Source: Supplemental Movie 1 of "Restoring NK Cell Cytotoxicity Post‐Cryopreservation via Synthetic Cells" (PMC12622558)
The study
The authors culture primary human natural killer (NK) cells alone or together with activated T cells and test how this affects NK cell movement and killing of tumour cells.

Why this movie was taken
It is a live-cell killing assay in 2D (cells on the bottom of an imaging plate, no collagen). Left panel (NK): NK cells cultured alone. Right panel (NK+CD4): NK cells co-cultured for 3 days with autologous CD4+ T cells (NK:T 1:2) stimulated with anti-CD3/anti-CD28 beads. The targets are K562 cells, a human leukaemia line lacking MHC class I that NK cells can recognise without antibody. Targets were loaded with calcein (green), a dye held inside cells with an intact membrane; NK and T cells carry no dye and appear only in the grey transmitted-light image. Effector-to-target ratio 2.5:1. Images every 10 min for 4 h at 37 °C, 20× objective; no clock is printed. Scale bars 40 µm.

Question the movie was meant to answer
What happens to the green target cells over time in each panel, and do the two panels differ?

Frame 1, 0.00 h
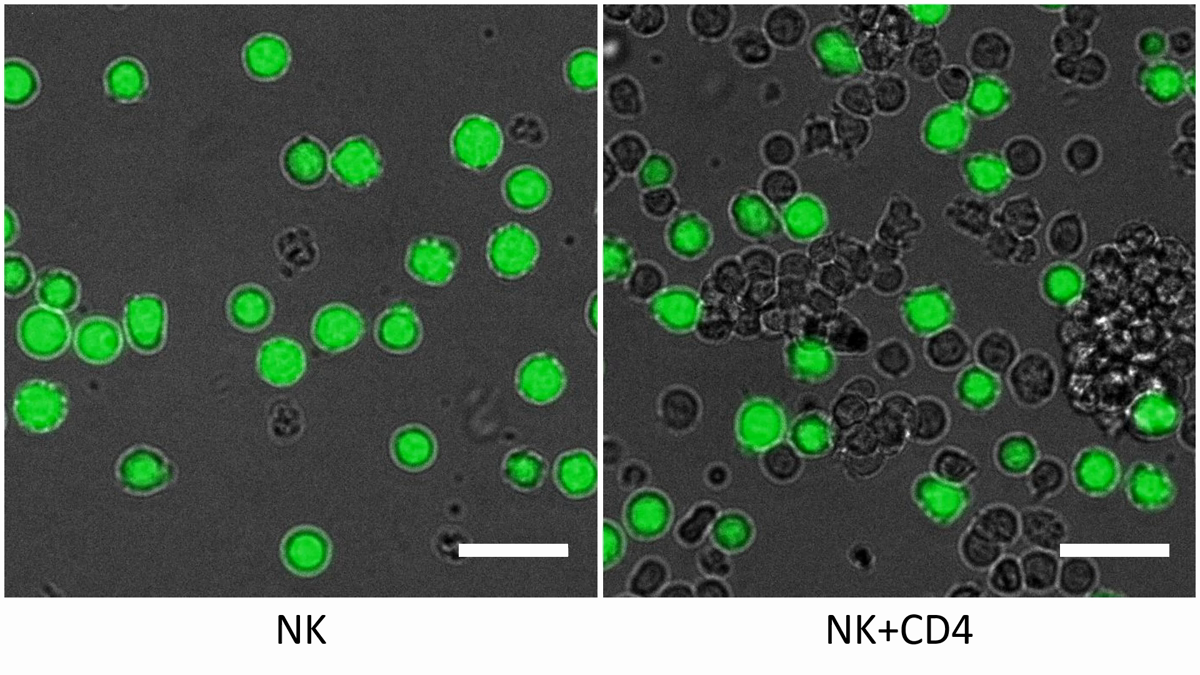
Natural killer cells are set against K562 leukaemia cells, which lack the MHC class I that would engage many of the NK cells' inhibitory receptors. In known NK killing, activating receptors bind target ligands, a tight synapse forms, and granules release perforin and granzymes; perforin pores or later membrane rupture would let calcein escape, so sudden dye loss reports a failing membrane. Activated CD4+ T cells secrete IL-2, which is known to promote NK survival, motility and granule content, and the assay asks whether co-culture makes killing faster or more extensive.

At the start, the targets look viable in both panels: about two dozen per field hold calcein, mostly as round, intact cells, with uneven brightness that probably reflects loading and cell size. The effector side already differs. Beside NK cells cultured alone, targets stand almost free of partners, and the few undyed bodies are small and granular, perhaps dying cells or debris. In the co-culture, many undyed lymphocytes lie singly or in clusters, including one large aggregate typical of activated lymphocytes, and many touch targets. Contact alone does not show a lytic synapse, and NK and T cells cannot be told apart here. This local imbalance in effector number, despite the stated 2.5:1 ratio, could itself affect target loss.

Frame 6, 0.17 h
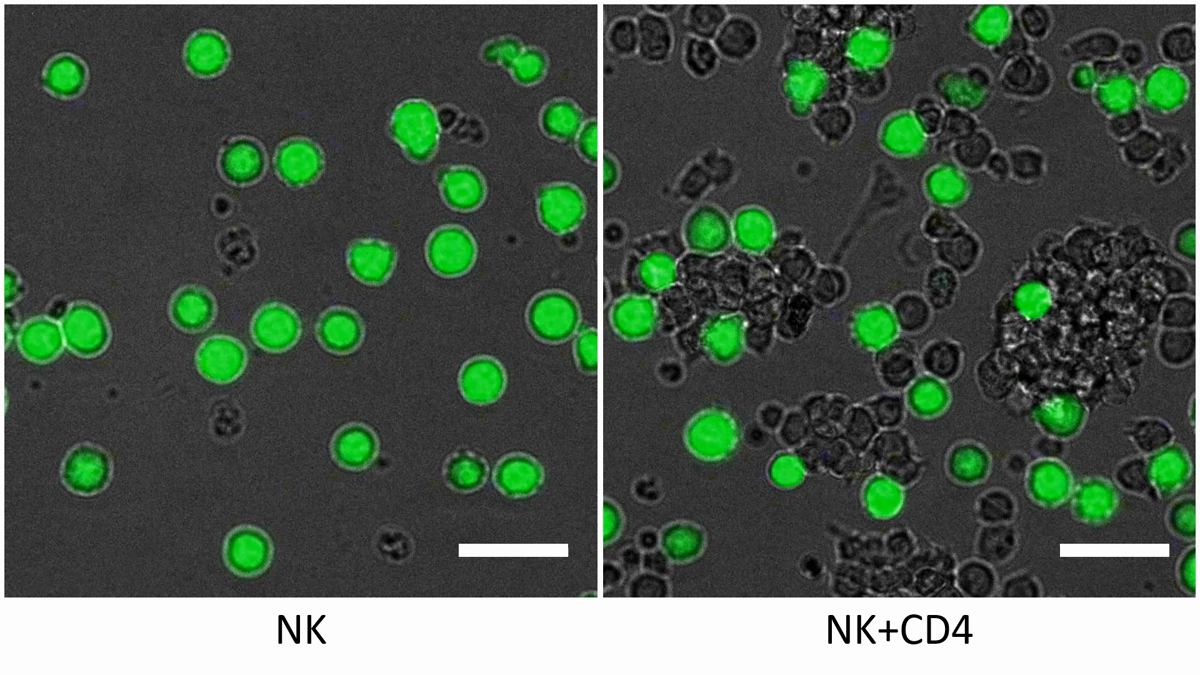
In the co-culture, the lymphocytes are already reorganising around the targets, whereas targets beside NK cells cultured alone remain largely unengaged. After allowing for a shared shift of the whole field, undyed cells have gathered into tighter clusters and several K562 cells now sit against or among them. This fits motile, adhesive, activated lymphocytes, with integrins such as LFA-1 probably holding them together. One undyed cell trails a long, thin process, probably from crawling.

Most targets in both panels still hold calcein, so membranes are largely intact. A possible first exception is a co-culture target beside undyed cells: it was bright and is now dim and patchy, consistent with perforin-mediated leakage, although focus or exchange with another target could explain it.

In the NK-alone panel, one target has a lobe and a small undyed body beside it, but keeps its dye. That could be an early contact or simply a shape change.

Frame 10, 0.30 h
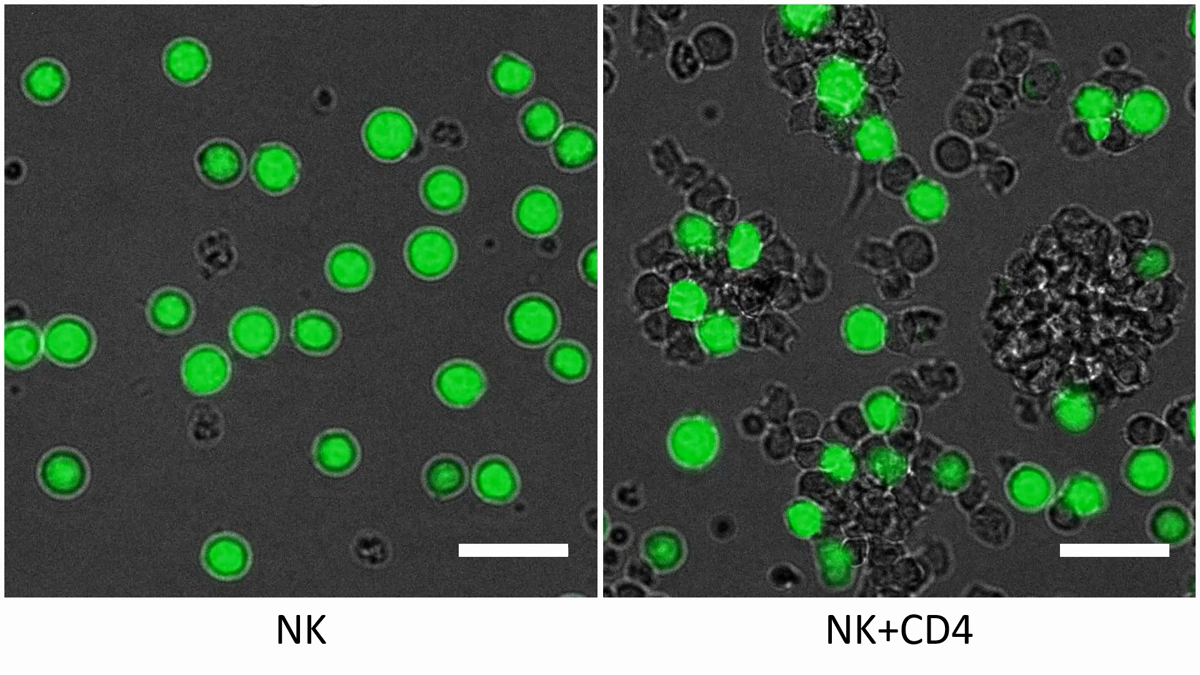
In the co-culture, lymphocytes are drawing K562 cells into shared clusters, and the first membranes have probably failed. After allowing for the field shift, targets that sat at cluster edges are now embedded among undyed cells and pressed into angular shapes, and two lower clusters appear to have merged. Adhesive, crawling lymphocytes would do this, giving NK cells repeated chances to form lytic synapses.

The dim, patchy target is no longer in its place. A cell with only a trace of calcein now lies nearby among undyed cells, plausibly the same target after perforin-mediated leakage. A bright target on the large aggregate and another above the patchy cell have no clear counterparts, but movement could explain these as well as dye loss. Many engaged targets still hold calcein, so contact precedes or does not guarantee lysis.

Beside NK cells alone, targets keep their dye. The lobed target has rounded up, making its earlier shape a reversible deformation rather than evidence of killing.

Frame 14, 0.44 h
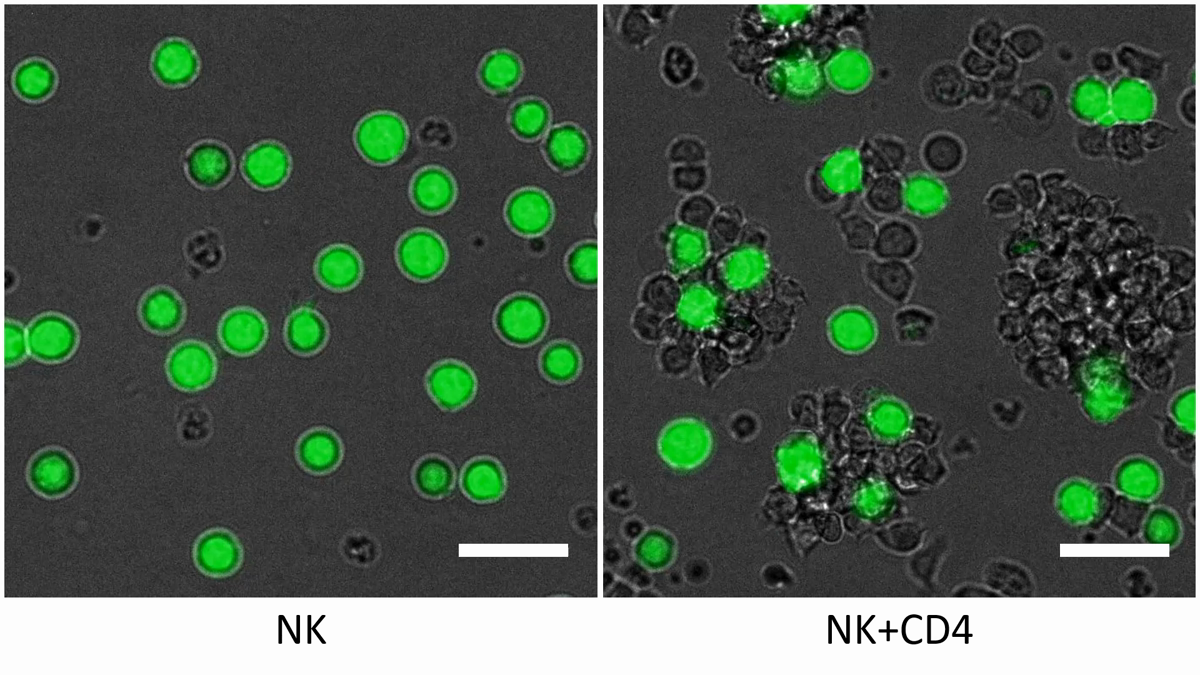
Killing in the co-culture now appears to be speeding up, mainly inside the shared clusters. The lower cluster has contracted, and about six calcein-holding targets have become three, with the dim, patchy ones no longer recognisable. The left cluster shows three instead of four. Some targets could be overlapping, since one remaining bright body is large, but stacking is unlikely to explain every loss. Perforin-mediated membrane failure is the simplest cause, perhaps helped by several NK cells engaging each target. Speckled or smeared calcein in targets at the upper and large aggregates may mark membranes failing now.

Contact still does not ensure lysis: the solitary central target keeps its dye after its undyed neighbours pull away. The small, angular cell left nearby holds a trace of calcein, perhaps as a dead target's remnant or a lymphocyte carrying target material.

Beside NK cells alone, all targets remain. One extends fine dyed strands, probably membrane protrusions, with no effector visibly attached, so this is not evidence of killing.

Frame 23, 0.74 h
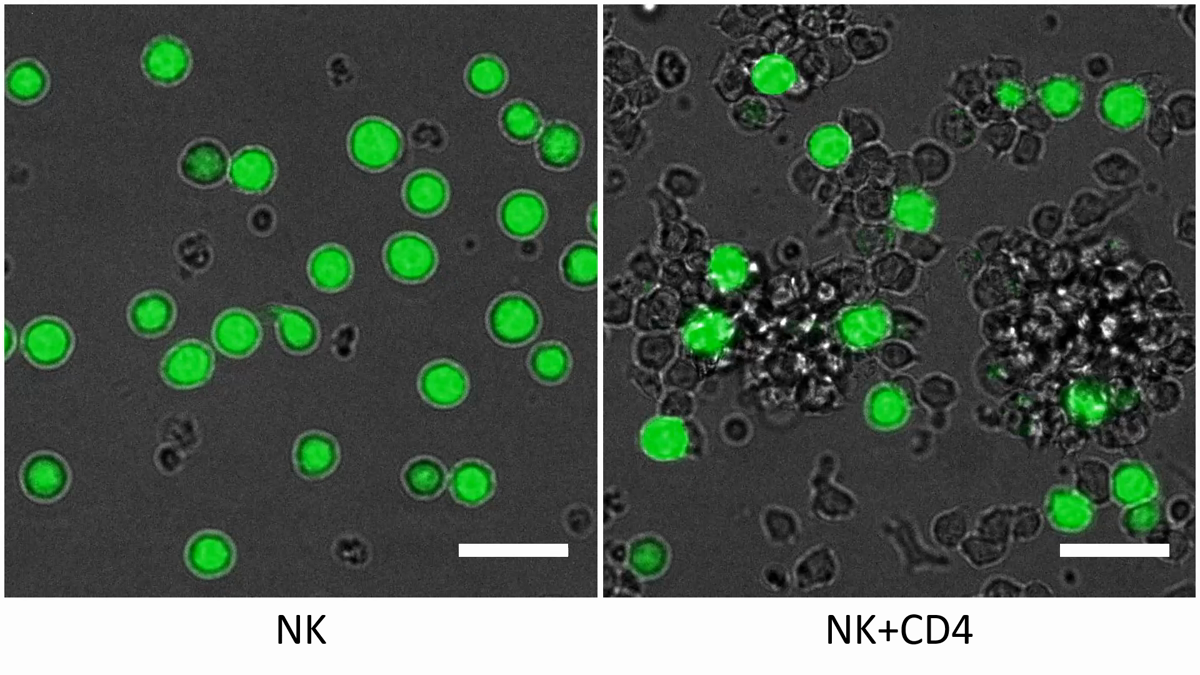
Lymphocyte adhesion in the co-culture has joined the left and lower clusters into one contracting mass, and killing continues inside it. Across these clusters and the two free targets beside them, calcein-holding K562 cells fall from eight to seven, then to five. One target turns dim and speckled among undyed cells before disappearing, as expected if perforin damage lets dye escape. In the middle group, a bright, angular target is replaced by a faint, patchy remnant, and another faint body lies below the upper aggregate. The large aggregate seems to draw in a neighbouring target, but only one patchy target remains, so one has been lost or hidden.

The solitary target that earlier escaped contact was probably recaptured, still holding dye. Clusters thus seem to recruit targets as well as kill them, although stacking limits exact counts.

Beside NK cells alone, targets keep their dye. A small undyed body touches one and separates without dye loss; the stranded target becomes teardrop-shaped, but its membrane still holds calcein.

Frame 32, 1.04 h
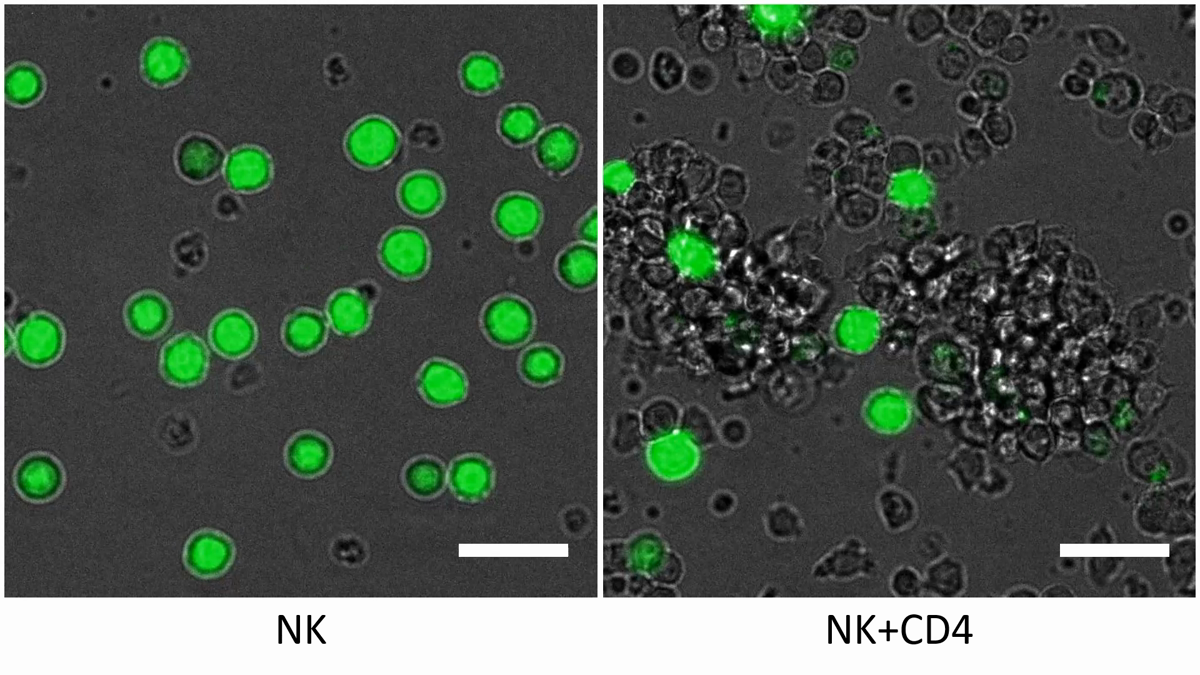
Killing in the co-culture has reached its steepest phase so far: clearly calcein-bright K562 cells fall from about fourteen to seven, most of the loss coming early in the interval. All three targets in the upper group on the large aggregate's side lose their signal. One leaves a large, round body with a patch of dye, which supports membrane failure in place rather than departure. Similar faint bodies lie within both large aggregates. In the left aggregate a bright target is replaced by a dim, speckled one, then by traces, as expected if perforin damage lets calcein drain before the corpse breaks up.

The aggregates spread toward each other, nearly enclosing another target, probably through continued lymphocyte crawling and adhesion. Several touched targets remain bright, so lysis is staggered, perhaps reflecting whether an NK cell or a T cell makes contact.

Beside NK cells alone, every target still holds some calcein. The teardrop target rounds up, and a neighbour moves toward it with a small undyed body attached, possibly an NK cell, without lysis. The dimmest target, paired with a bright one, has drained steadily to about half its starting signal with its round outline intact. Such slow loss, beginning with no effector clearly attached, looks like leakage rather than sudden perforin lysis; calcein is known to have a high spontaneous release (PMC4619620).

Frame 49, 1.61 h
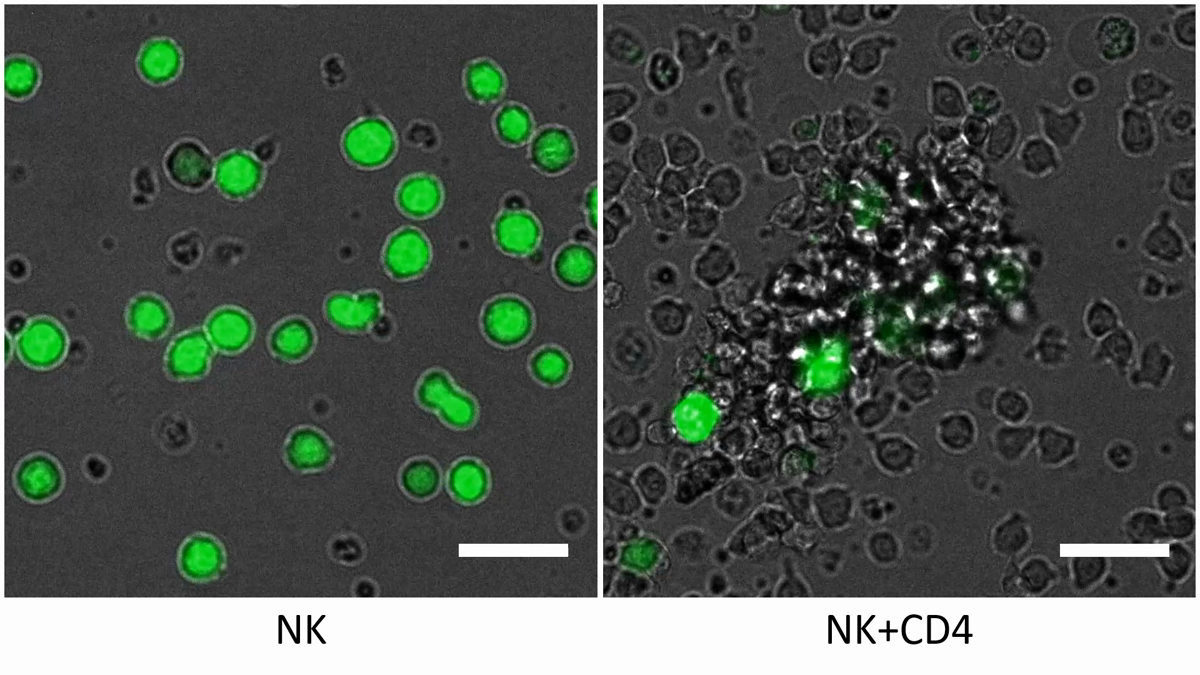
The co-culture lymphocytes have pulled the two large aggregates into one thick mass, and killing has nearly exhausted the targets in view. Clearly calcein-bright K562 cells fall from seven to two, although the one at the field's upper edge may simply have left. In the left aggregate one target, then another, shrinks to patchy traces. Later the upper target, drawn against the mass, is replaced by a patchy remnant, as expected if perforin opens membranes in place. Two central targets are pushed together, then only one remains sharp beside a diffuse glow, which could be leaked dye or a target lifted out of focus. The large lower target, intact beside lymphocytes for most of the interval, is now joined to the mass and still bright.

Beside NK cells alone, effectors are arriving: free undyed bodies rise from about 13 to 24, and several small, compact ones attach to targets or move between them, as NK cells would; settling or migration into view could bring them. Lysis does not yet follow, since the bright targets all keep their dye. One target elongates and pinches into two joined lobes, either dividing or deforming its cortex. Another bends toward an attached undyed body, a possible synapse. The slowly draining target loses about 40% of its remaining signal while small undyed bodies come and go beside it, so leakage continues, with or without help from NK cells.

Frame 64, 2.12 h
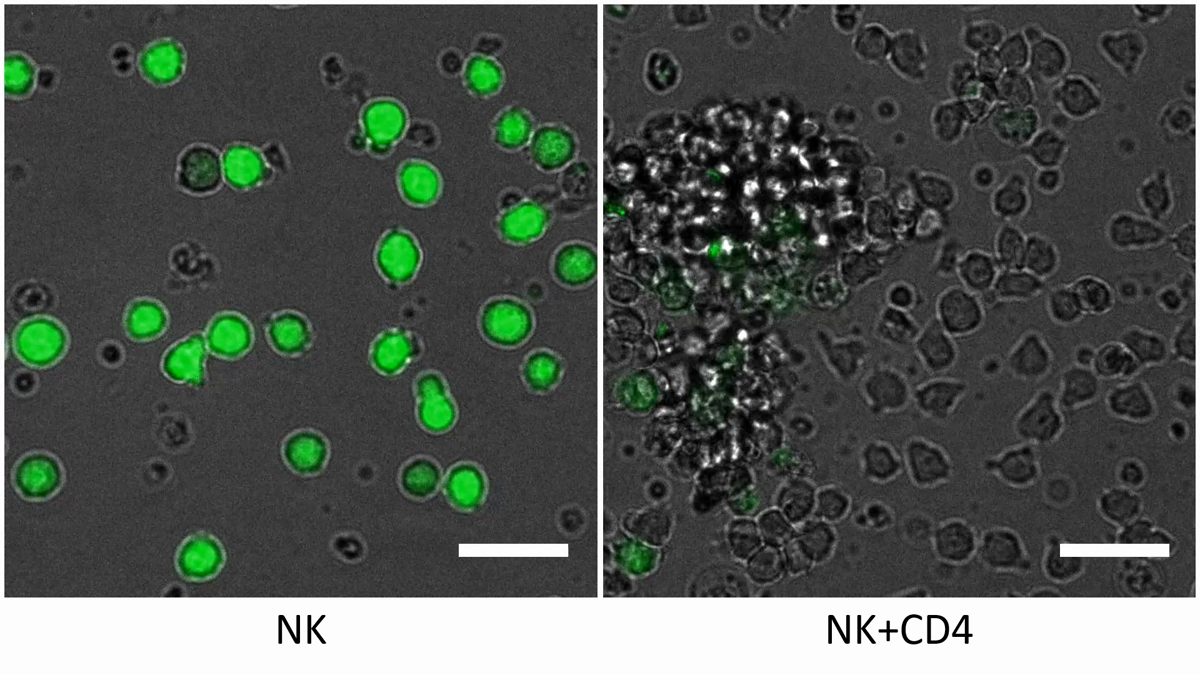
The co-culture has now destroyed the last strongly calcein-bright K562 cells in view, so killing here slows largely for want of targets. The large lower target goes first: it becomes dim and speckled among lymphocytes, then faint, as expected if perforin-damaged membranes leak. The central target stays bright inside the mass for longer, then breaks into patches and finally traces. A dimmer target at the lower margin, outside the mass, still holds dye.

The lymphocytes round the upper mass into a compact, multilayered ball, while the looser lower part thickens into a second one. Both shift relative to that marginal target, so the aggregate itself is moving, probably through cell adhesion and contraction. Its thickness could hide some residual dye.

Beside NK cells alone, the first abrupt death has probably occurred. A bright target cut by the field's edge is replaced, between two successive images, by a granular, undyed body in the same place with another undyed body against it; the corpse then moves into view with a trace of dye. Earlier an undyed cell had sat against that target, which fits perforin attack without proving it. In the upper group a large target, touched by an undyed body, pushes out small, faintly dyed blebs while its main body keeps calcein, so apoptosis may be starting there. The two-lobed target becomes one body, then teardrop-shaped, then lobed again, which favours cortical deformation over division.

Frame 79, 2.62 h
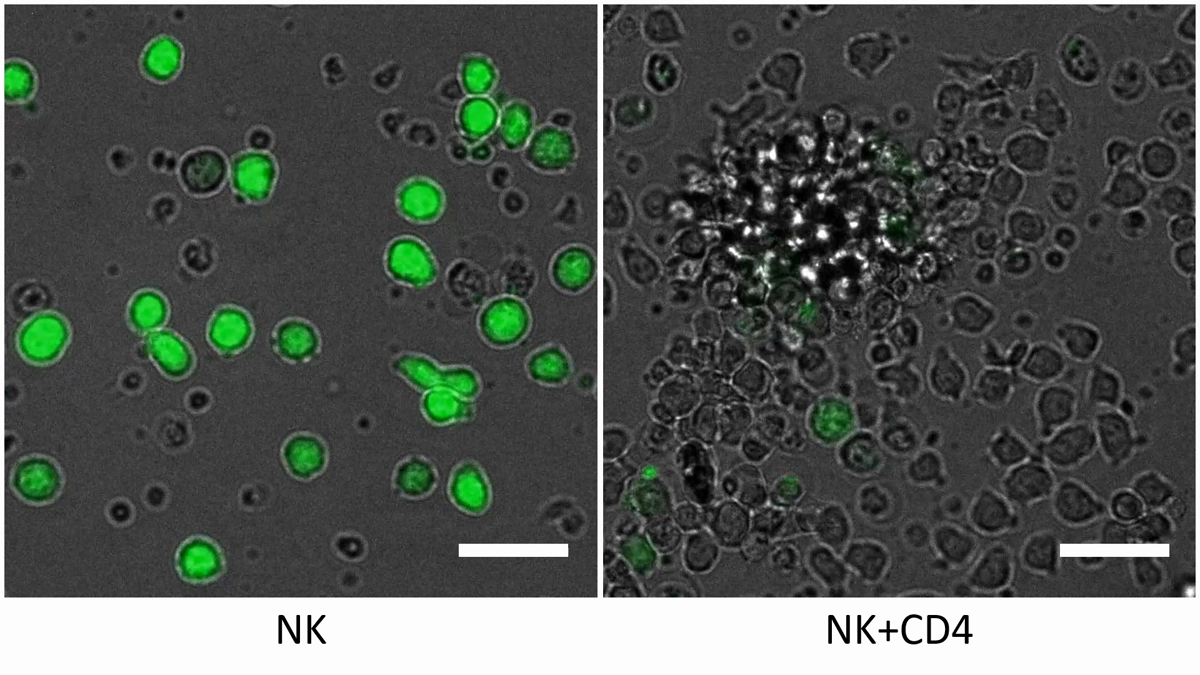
Natural killer cells cultured alone now make their clearest probable kill. One bright target in the upper group has carried a small undyed body for about six successive images, and the ghost that came in from the edge now touches it too. It then loses its dye between two images, leaving a large, granular, undyed body in almost the same place, with two small undyed bodies lying free beside it. Long contact, sudden dye loss and separation are what an NK cell that kills and detaches would give. In antibody-driven NK killing elsewhere, contact before death ranged from minutes to almost 3 h (PMC8008054). Spontaneous death remains possible.

The large blebbing target shrinks, its dyed body falling from about 13.5 to 11 µm across, and keeps bright calcein as it drifts toward its neighbours. Shrinkage with blebs suggests apoptosis with the membrane still closed; NK-killed K562 cells can keep calcein in apoptotic bodies (PMC4619620). The lobed target stretches along a neighbour without leaking.

In the co-culture, the upper ball stays compact, but the lower one opens into a looser sheet of lymphocytes, so its compaction was transient. Adhesion there may be weakening as few intact targets remain. Residual dye is mostly patchy, and the marginal target has dimmed gradually. A speckled, moderately dyed cell appears below the ball late on, perhaps released or uncovered rather than newly attacked.

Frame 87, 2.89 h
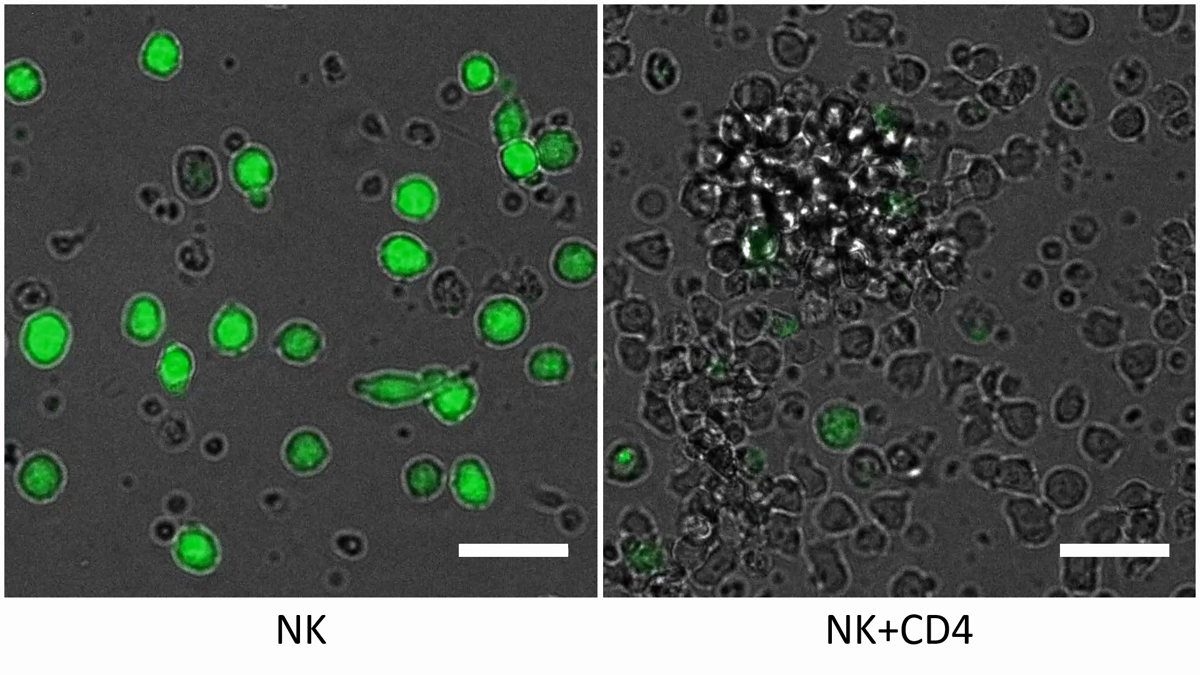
Natural killer cells cultured alone make no further clear kill here: every dye-holding target can still be matched, so lysis remains rare beside them. The lobed target pulls out into a long, tapered shape beside its neighbour and keeps its calcein, so its repeated deformation still reflects a flexible cortex rather than a failing membrane. In the upper group, one bright target appears to have slipped around its neighbours. Another target has a small dyed bulge, perhaps a bleb. The dead cells remain as ghosts, one with a trace of dye.

In the co-culture, lymphocyte adhesion has tightened again. The upper ball is slightly more compact, and part of the lower sheet gathers into a crowded band, so its earlier loosening was not lasting disassembly. A brighter patch at the ball's edge is probably residual calcein moved or refocused by this rearrangement. The speckled cell below the ball hardly changes, so it could be a damaged cell retaining some dye or a dim surviving target.

